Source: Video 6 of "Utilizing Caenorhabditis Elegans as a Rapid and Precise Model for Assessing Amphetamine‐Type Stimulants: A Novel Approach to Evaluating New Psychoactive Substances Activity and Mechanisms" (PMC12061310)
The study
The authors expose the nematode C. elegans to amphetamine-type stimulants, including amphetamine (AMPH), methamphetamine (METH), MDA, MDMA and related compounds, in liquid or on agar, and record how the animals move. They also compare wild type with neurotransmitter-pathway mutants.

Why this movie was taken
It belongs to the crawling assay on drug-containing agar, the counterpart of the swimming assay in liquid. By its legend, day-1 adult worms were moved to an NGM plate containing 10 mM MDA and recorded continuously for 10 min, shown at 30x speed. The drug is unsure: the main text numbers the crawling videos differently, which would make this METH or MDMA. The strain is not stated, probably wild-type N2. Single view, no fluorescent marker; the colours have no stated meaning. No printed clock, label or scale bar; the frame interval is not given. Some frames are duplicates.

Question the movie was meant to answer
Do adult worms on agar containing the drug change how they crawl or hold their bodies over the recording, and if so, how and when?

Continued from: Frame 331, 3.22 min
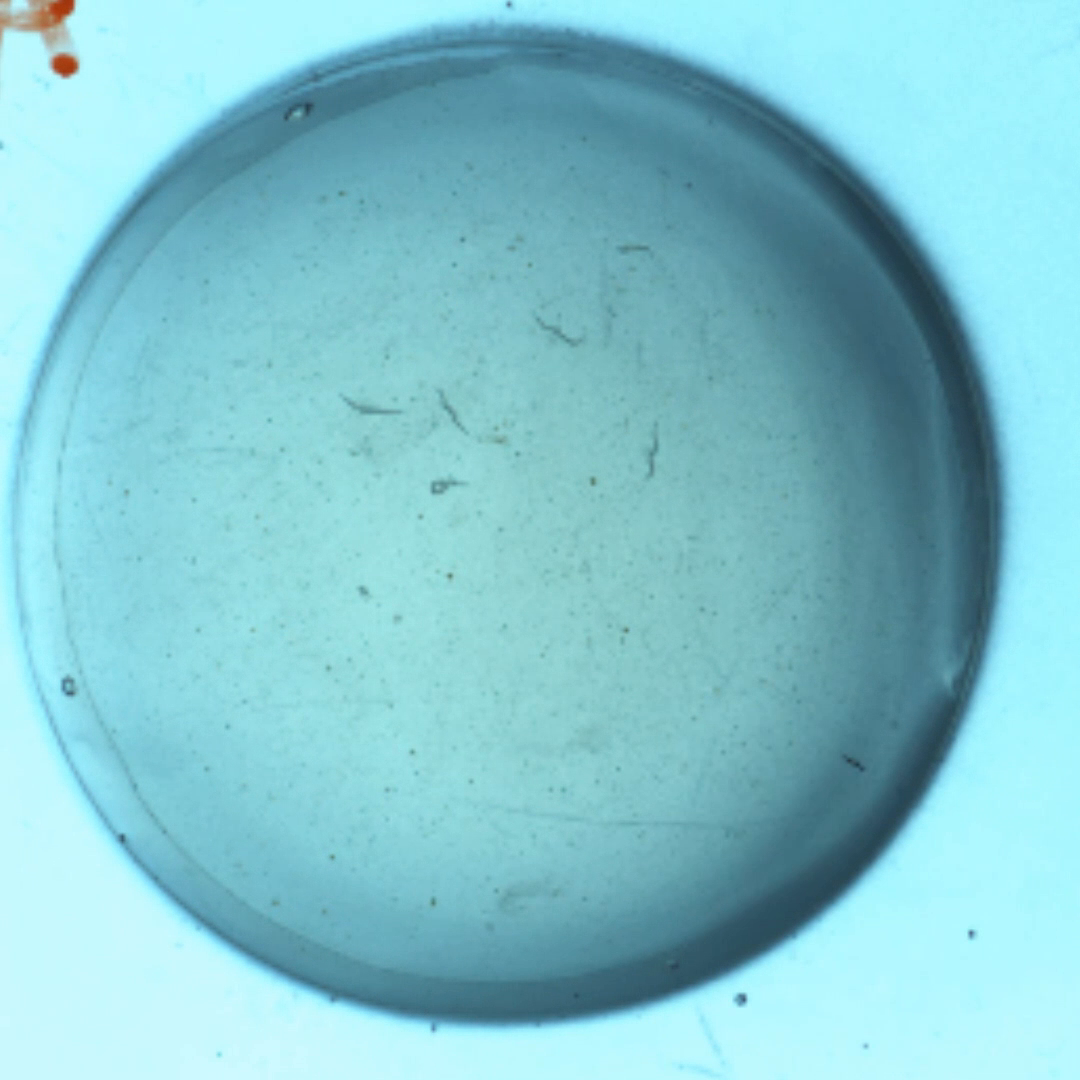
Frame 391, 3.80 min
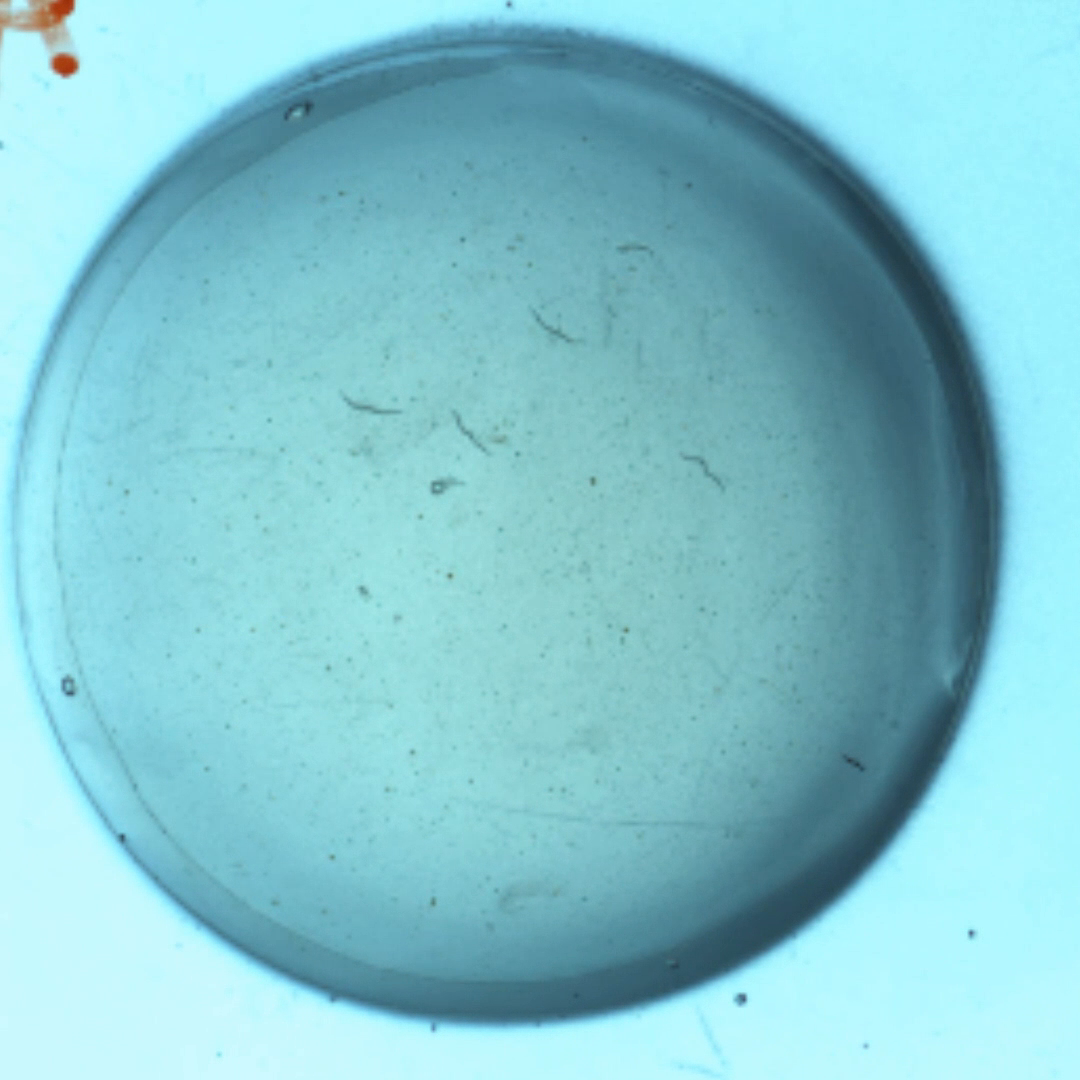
One adult, the latest to land, still generates a coordinated turn and travels, while the rest of the group is slow or static. It first backs up about a third of a body length from 3.22 min while bending into a hook by 3.41 min, then swings its leading end the other way and is S-shaped by 3.51 min. Its body follows through these bends until 3.80 min, so contraction is probably passing along it. No pick appears in this interval, so fresh handling is not needed to sustain this. Once under way it advances at about 0.06 body length per second, roughly a quarter of the second worm's pace soon after landing; low drive from the drug is possible, as is lack of food or ordinary variation.

The worm placed as a coil remains closed in every view. Handling may have started the ring, but persistent one-sided contraction, or injury, now seems needed to maintain it. Its nearest neighbour creeps under half a body length as its bends flatten. The first and second worms barely move, although they lie in shallow bends rather than coils, so poor travel does not depend on coiling.

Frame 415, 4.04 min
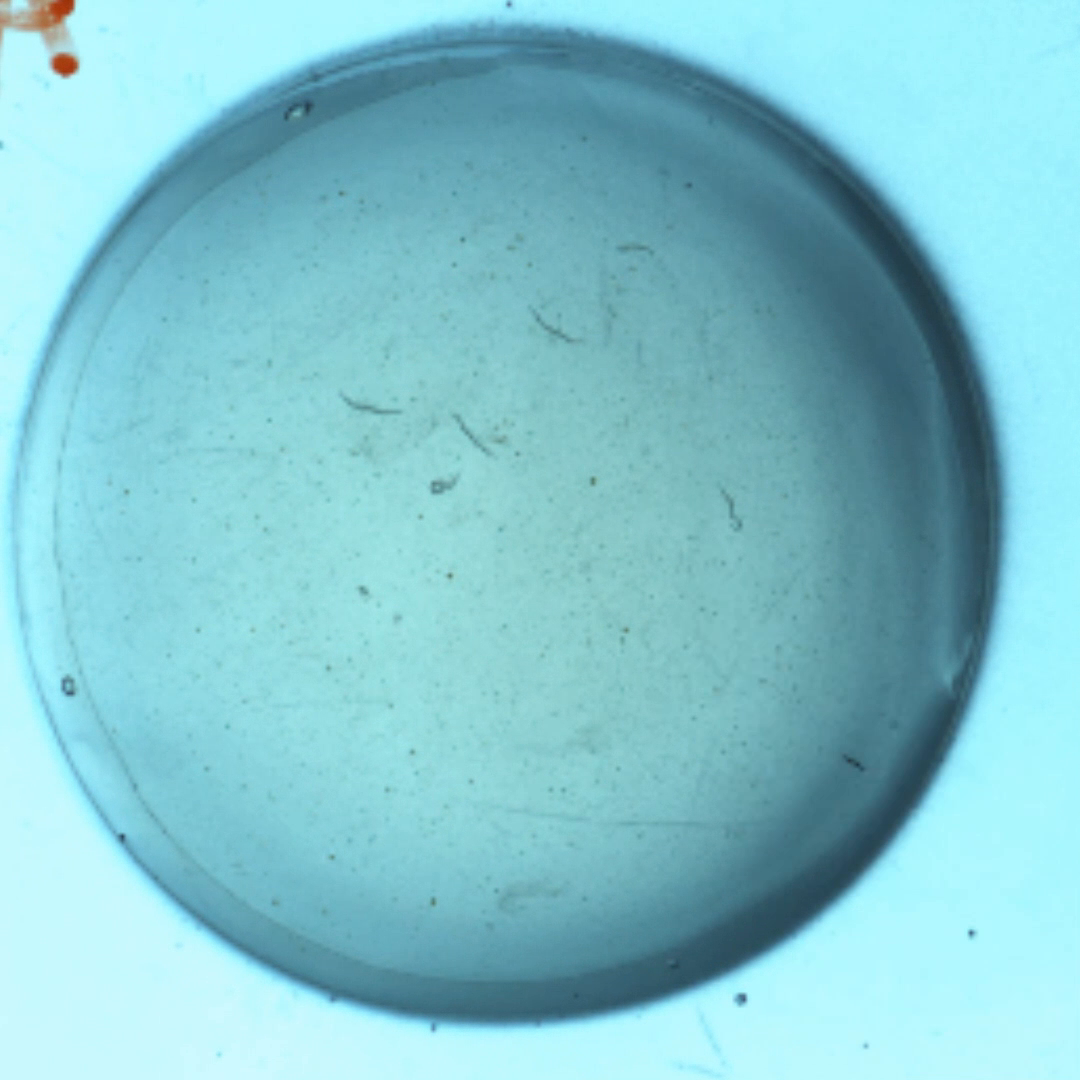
The travelling adult keeps crawling at the pace it had reached before, about 0.06 body length per second. It gains nearly one body length in about 14 s; the longer time in the last interval came from backing up and turning first, not from weaker crawling. Its rear end now lies about where its leading end was, so the body follows its own path as it steers into a steeper course. By 4.04 min the leading end is hooked, as in the start of another turn. The pick returns repeatedly from 3.82 min and reaches this worm at 3.96 min, yet its speed hardly changes, so handling neither drives nor stops it visibly. Its drive is steady over half a minute, but remains well below the second worm's early pace.

The coiled worm stays closed, but between 3.80 and 3.94 min its free end swings from pointing outward to bending upward. It is therefore alive, with some muscle still under control, while the ring itself remains contracted. The pick visits fall in the same seconds and may have evoked this. Its nearest neighbour flattens its bends almost to straight, shifting only slightly. The rest hold shallow bends, and no new worm is evident. Motor output still differs sharply between animals on the same agar.

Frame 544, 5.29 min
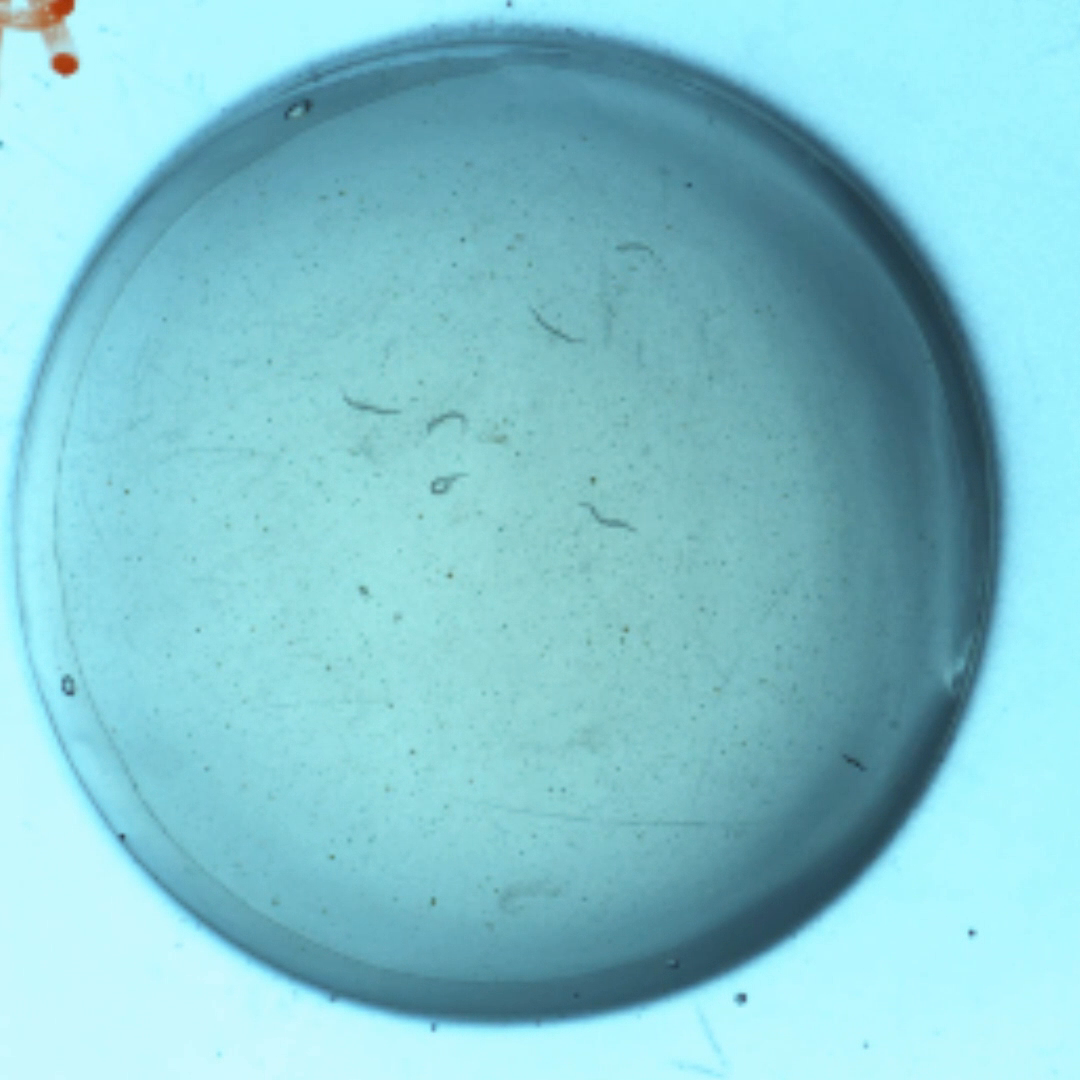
The travelling adult speeds up briefly, then loses propulsion while keeping its body wave-shaped. Its hooked end leads it onto a new course, and it crawls about one and a half body lengths by 4.25 min, roughly twice its previous pace though still about half the second worm's early pace. The pick had been close just before, so touch may have aroused it. Over the next minute it creeps only about half a body length, mostly in one short advance near 5.0-5.2 min, and its opposing bends shift shape slowly. Muscle can still contract on both sides, so low motor drive or slow wave passage is likelier than paralysis. Building drug action could cause this; pausing without food is also possible.

The coiled worm's neighbour stays nearly straight until 4.66 min, then develops opposing bends and becomes an arch by 5.09 min, shifting about half a body length. Its long stillness was therefore reversible. The ring persists, now for two minutes, but it is loosening: from about 4.25 min a clear gap opens inside a loop that had been almost closed up, while its free end stays out. Its one-sided contraction is thus easing or being reshaped rather than rigid. The others hold shallow bends. Slowing is now common to most animals, though posture still differs.

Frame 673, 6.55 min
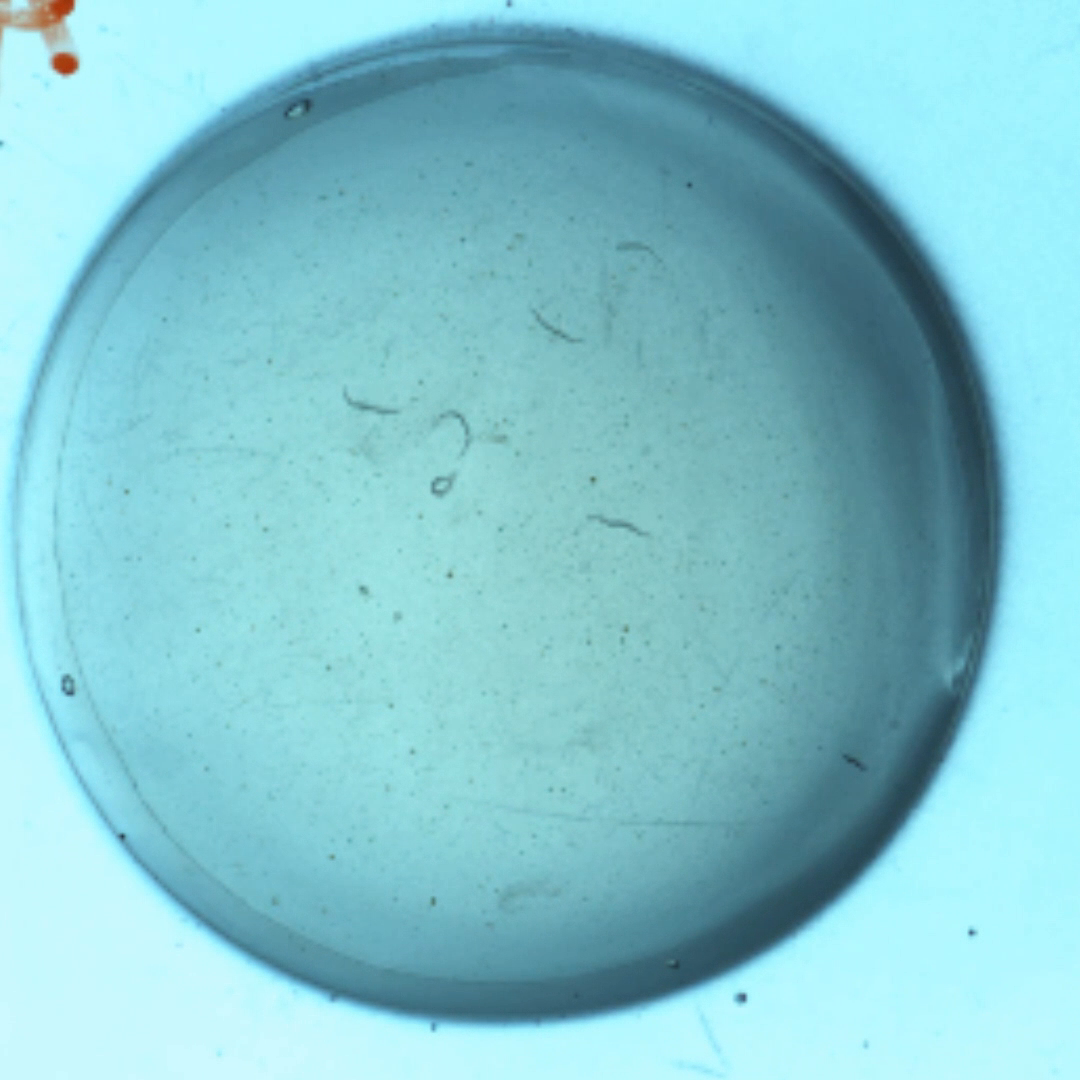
The group has now settled into near-immobility, at a time when exposure should be building. The traveller slides back about a quarter of a body length, flattening its opposing bends, and stops by about 5.6 min, some three minutes after it landed. It then stays almost still for the rest of the interval. The coil's neighbour reshapes its arch and shifts toward the ring by 5.50 min. The ring widens abruptly between about 5.3 and 5.5 min as its free end swings to meet the neighbour, so together they look like one long hook. After a pause the neighbour begins to draw back slightly from about 6.2 min. The ring has lasted over three minutes. The second worm curls up one end between about 5.4 and 5.9 min without travelling, and the other worms only hold shallow bends.

Such convergence in separately landed animals, with no pick in view, makes a drug-induced loss of locomotor drive likelier than handling or ordinary pauses, though a control is missing. The worms do not shorten noticeably, which argues against whole-body hypercontraction. The late end-bending and loop changes show that some muscle is still driven, so complete flaccid paralysis has not set in for every animal. Failing rhythm generation and weak motor output both remain possible.

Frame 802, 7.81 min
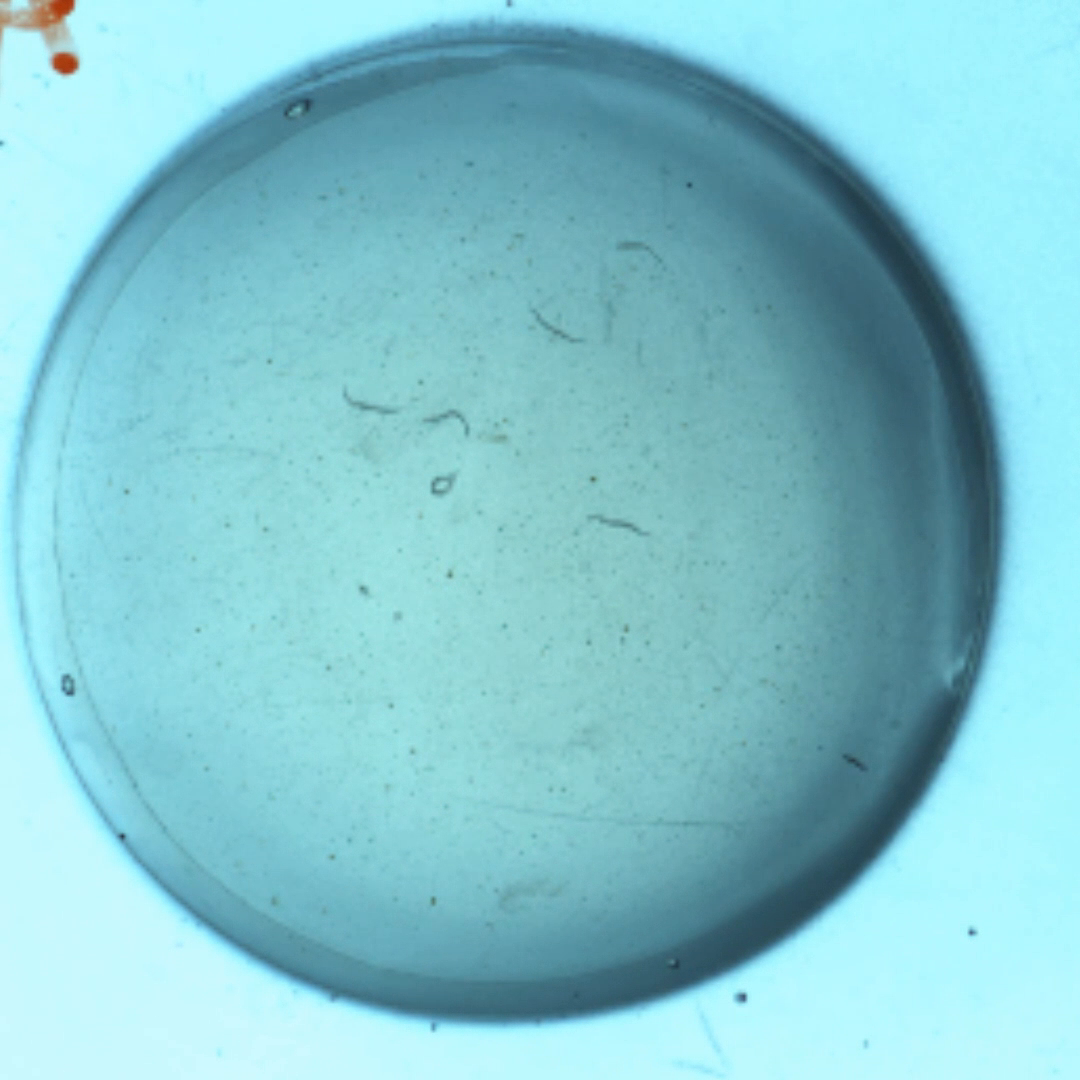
The group remains nearly immobile, but one adult still produces slow, coordinated movement, so paralysis is not complete. The coiled worm's neighbour draws its near end away from the ring as its far end advances. Its deep arch becomes two opposing bends, and it slides along its own path in two bouts, one up to about 6.8 min and another at about 7.3-7.7 min, with stillness between. Its middle moves only about a fifth of a body length, its ends somewhat more. In other work an undisturbed adult covers that in seconds. Muscle on both sides must still be shortening in turn, so weak, intermittent drive or slowed rhythm generation fits this animal better than flaccid paralysis. The drug is a likely cause, though starvation or handling could contribute.

The ring stays closed, now for over four and a half minutes, and its free end is distinct again. The others hold shallow bends with at most slight reshaping. The arched worm beside a tailed ring recalls the opening still, which probably came from this late phase or later; its coil would then be this persistent one, not an ordinary turn.

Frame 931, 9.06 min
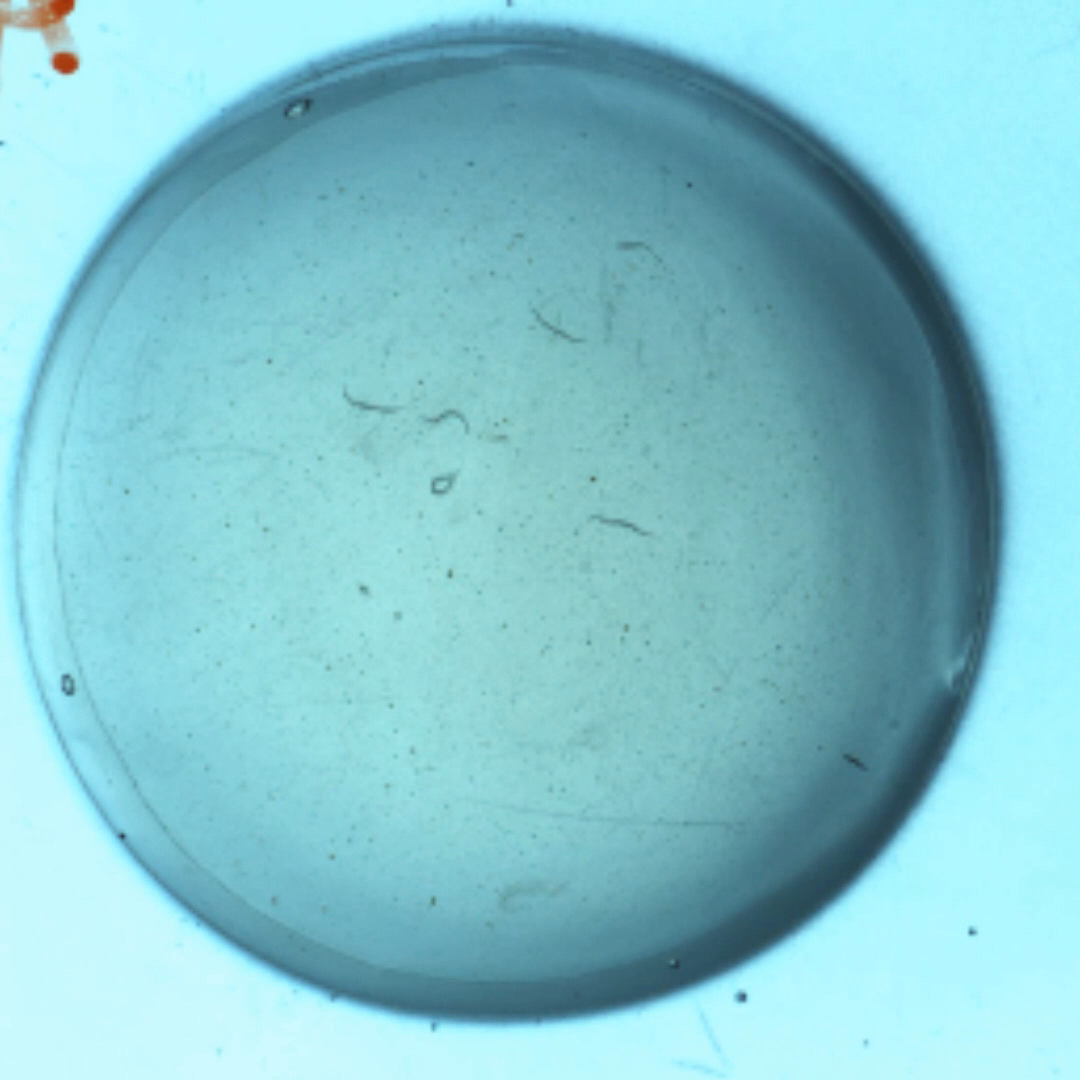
The group has now become almost completely still, including the one adult that was still creeping in the last interval. The coiled worm's neighbour keeps its two opposing bends, with only a slight change at the crest, and makes no clear progress in 75 s. The isolated worm on the other side of the group shifts by at most about a twentieth of a body length, and the rest hold their shallow bends. Its slow rhythm has therefore stopped or become too weak to move the body, which fits deepening loss of motor drive under continued exposure, although starvation and the missing control still limit that reading.

The ring has stayed closed for nearly six minutes, and its free end no longer moves clearly. Because nothing changes shape, sustained contraction is now harder to tell from a relaxed body held by the surface film. No worm visibly shortens, so whole-body hypercontraction remains unlikely. Without a touch test, reversible quiescence, flaccid paralysis and death cannot be separated.

